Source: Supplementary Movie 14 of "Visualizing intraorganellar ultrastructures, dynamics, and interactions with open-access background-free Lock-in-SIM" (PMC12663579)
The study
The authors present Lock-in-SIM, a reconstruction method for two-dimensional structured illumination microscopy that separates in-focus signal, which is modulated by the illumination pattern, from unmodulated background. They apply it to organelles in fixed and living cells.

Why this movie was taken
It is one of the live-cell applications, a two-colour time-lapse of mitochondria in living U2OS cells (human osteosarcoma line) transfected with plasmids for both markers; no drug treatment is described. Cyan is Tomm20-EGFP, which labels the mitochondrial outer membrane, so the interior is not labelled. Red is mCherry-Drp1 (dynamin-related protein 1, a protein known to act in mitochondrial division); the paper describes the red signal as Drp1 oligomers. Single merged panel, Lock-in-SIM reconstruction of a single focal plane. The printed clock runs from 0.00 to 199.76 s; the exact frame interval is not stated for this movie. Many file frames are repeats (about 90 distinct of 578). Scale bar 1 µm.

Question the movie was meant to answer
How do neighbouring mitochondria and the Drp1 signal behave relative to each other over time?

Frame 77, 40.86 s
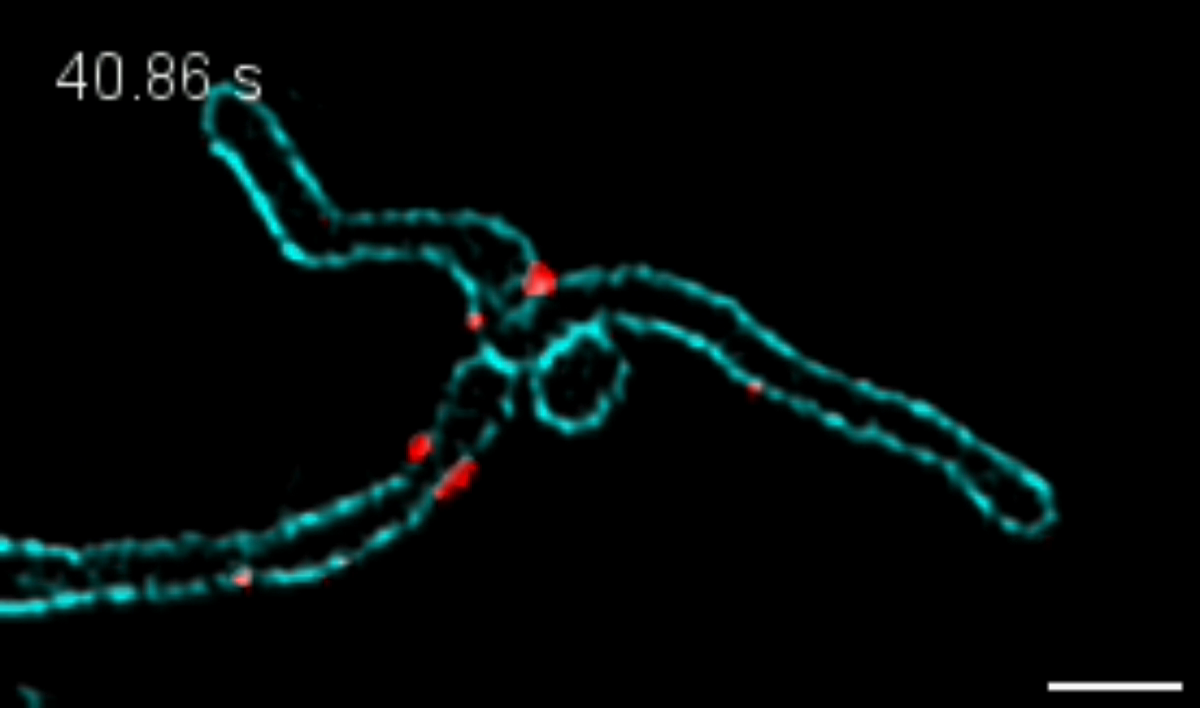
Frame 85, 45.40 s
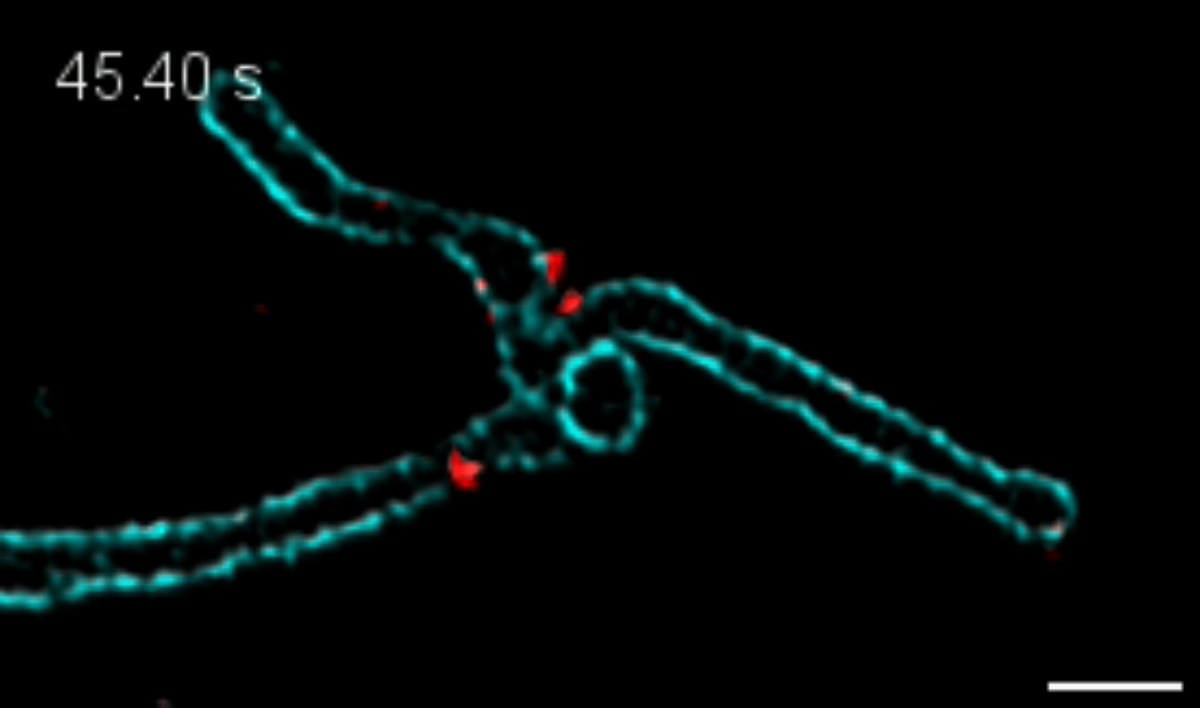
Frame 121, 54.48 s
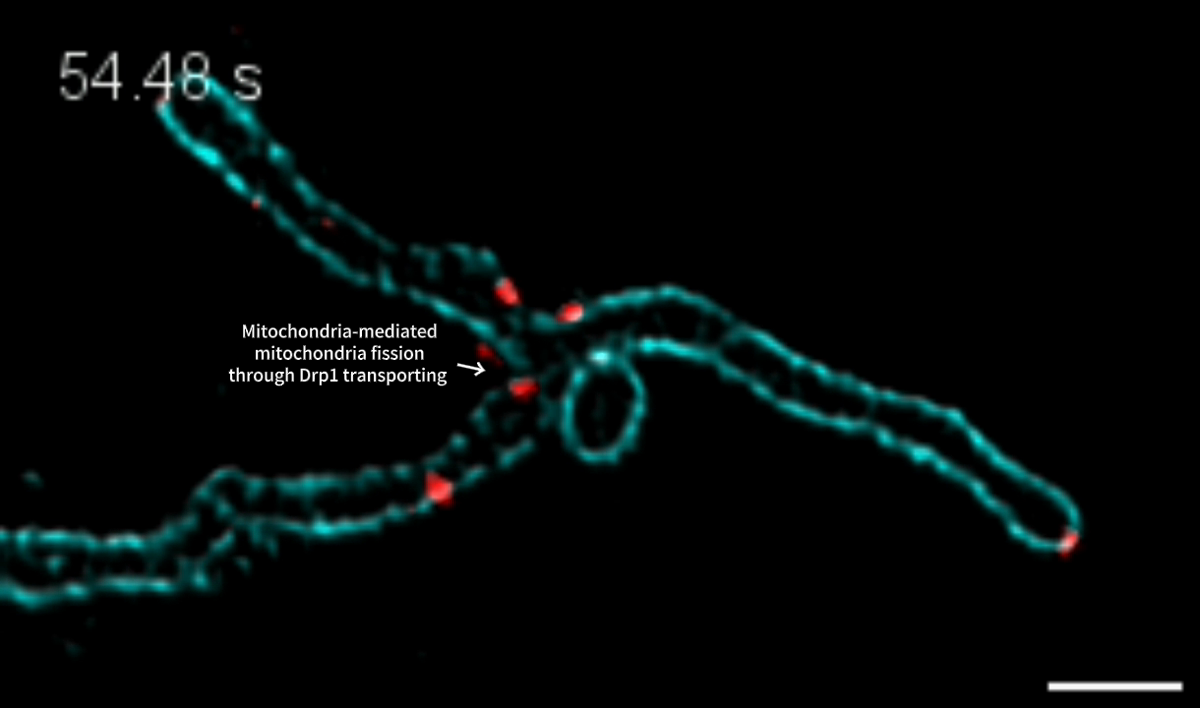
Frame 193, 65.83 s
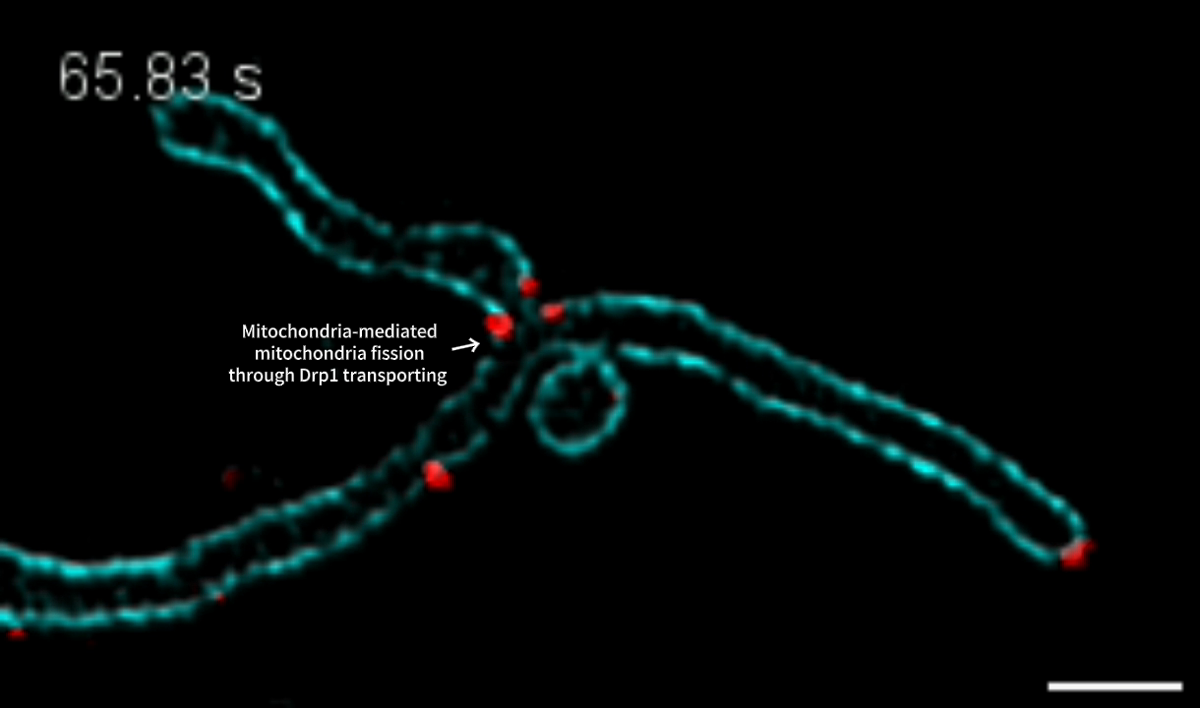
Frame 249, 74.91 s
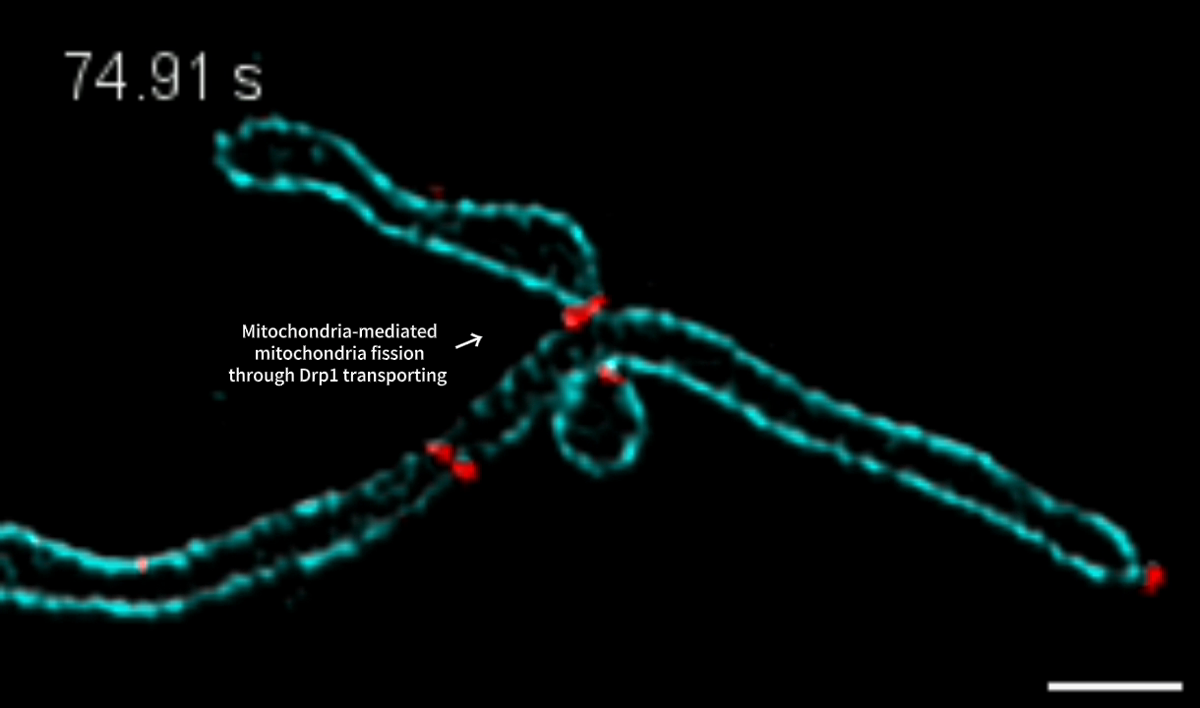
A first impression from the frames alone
One Drp1 cluster seems to pass across a mitochondrion-mitochondrion contact and then join a collar on the recipient. Seen: Drp1 marks the contact at 50-52 s, caps the pod at 54.5 s, forms one cluster at 56.8-61.3 s, lies mainly on the arm's wall by 63.6-65.8 s, and becomes part of a bar across the arm's end at 70-75 s. From 56.8 s it never vanishes and moves in small steps. This is the authors' transport idea. The complication is that the same arm wall carried Drp1 at about 41-48 s, so the cluster may have gone from arm to contact and back, and the contacting membranes also moved. The direction and origin of the transfer are inferred.

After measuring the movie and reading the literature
Drp1 joins a cut; its source is unresolved
In one filmed event, a spot of the division protein Drp1 at the contact between two mitochondria joins the band where one is cut, but several Drp1 spots could have supplied it and the touching mitochondria end up joined into one tube, so a hand-over from one to the other is not shown.

This rests on one event in one movie, and the deciding tests (photoconverted pod Drp1, content mixing, raw channels, faster frames) cannot be run here. A test I could run went against a confident origin for the Drp1: 29 of 283 strong spots appear with no spot within 0.49 um a frame earlier.

Seen: from 49.94 to 68.10 s a Drp1 cluster is at the contact between pod tip and upper arm in 9 of 9 frames, moving 0.05-0.21 um per step. It looks pod-side at 54.48 s and arm-side from about 61 s. Its distance from the opposite-shoulder spot falls from about 0.7 to 0.33 um, they form a bar by 70.37 s, and the arm separates at about 91 s. Its red signal rises two- to threefold, so it is not one unchanging packet.

Source: one frame before the bright cluster there are four candidates. A weak spot is already at the contact (0.08 um), a ring-wall spot is 0.25 um away and gone in the next frame, an arm-wall spot is 0.49 um away, and the pod's shaft cluster is 0.91 um away. The arm wall carried Drp1 in 5 of 5 frames from 38.59 s, as the first reader suspected, and no pod-tip precursor is visible at 34-45.4 s. But the pod cluster dims at 47.67 s, and red sums do not identify the donor. Origin is therefore unresolved; the pod is the least supported, not excluded.

Membranes: the pod and right arm end as one tube. The barrier between them is 0.20-0.28 of wall brightness in 9 of 11 late frames, while merely touching tubes give 0.45 or more in 5 of 5. The barrier first falls at 54.48 s, is back at 0.41 at 61.29 s, then stays at or below 0.35 to 95 s. Joining before scission is likely; joining during the apparent transfer is possible. If so, Drp1 needed no jump between membranes. An internal wall at the joint also leaves it uncertain that the two arms were one mitochondrion to begin with.

The paper reports this event as transfer. Its panels skip 38.59-49.94 s and its scheme ends with three separate mitochondria. Supp. Fig. 36b offers a second case as stills. Motile, merging Drp1 and fusion followed by fission are both known.

Verdict: cluster and collar confirmed; transfer neither shown nor refuted; already the authors' claim. What remains new is small: unshown alternative sources and a joined end state, in one event.

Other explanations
1. Authors' reading: Drp1 carried by the non-dividing pod crosses an intact contact. For: pod-side position at 54.48 s, later arm-side; shaft cluster dims 157 to 114 k. Against: no pod-tip precursor at 34-45.4 s; nearest pod cluster 0.91 um away. 0.15-0.2.
2. Arm-wall Drp1 slid to the contact. For: 5 of 5 earlier frames; arm spot fades as contact spot brightens. Against: 0.49 um in one unresolved step, about 4 times the mean speed in PMC4755738; 10% of strong spots appear with nothing that near. 0.35.
3. Local assembly, or arrival from cytosol, out of plane, or the ring spot. For: weak seed 0.08 um away, ring spot 0.25 um away and gone next frame, 2-3 fold growth. Against: coincident fading of the arm spot. 0.45.
4. Membranes shifted past a cluster that stayed on one of them: steps of 0.05-0.21 um match junction motion and touching walls are unresolved. Not excluded; compatible with 2 and 3.
5. Registration, sequential colours, thresholded display: could misassign pod versus arm at 54.48 s; untestable in this merged file.
6. Upper and right arms were already separate or overlapping tubes: arm-to-arm barrier 0.43-0.56 in most frames before 50 s although nominally one mitochondrion. This weakens both the fission reading and the barrier measure.

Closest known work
Nearest: PMC12663579 (opened; source), the same event and claim. Left as new here: only the unshown frames with alternative Drp1 sources and the joined end state, in one event.
PMC4755738 (opened): Drp1 oligomers move along a mitochondrion (46.9 nm/s), merge, mature and engage in fission; notes apparent cytosolic arrivals could come from another membrane. Same: motile, merging Drp1. Differs: the passages read do not follow transfer at a mitochondrion-mitochondrion contact.
PMC3359327 (opened): fusion followed by fission is 0.24 of sequential events in HeLa; passages read do not image Drp1.
PMC13364638 (opened by keyword): Drp1 oligomers diffuse along mitochondria and stall at preconstricted sites.
PMC9725753, PMC10052876 (abstracts only): fission and fusion machinery share ER-associated nodes; DRP1 and OPA1 at branch points and tips.

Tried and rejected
My first draft favoured an arm origin (0.55) using matched red sums before and after; withdrawn, because a ring spot 0.25 um away was left out of the sum and 29 of 283 strong spots appear with nothing within 0.49 um. That test pools spots near the image edge and threshold flicker, so 10% is approximate. Repeated frames as a cause of persistence: rejected. Caption and arrow pixels were screened by whiteness. Barrier seed jitter was uninformative because seeds snap to the same minima. The late barrier control separates joined from touching tubes in most frames but not all (P-R 0.48 at 99.88 s and 0.41 at 199.76 s), and ring-wall values fall to 0.30-0.39 in 4 of 11. Movie 13 has no Drp1.

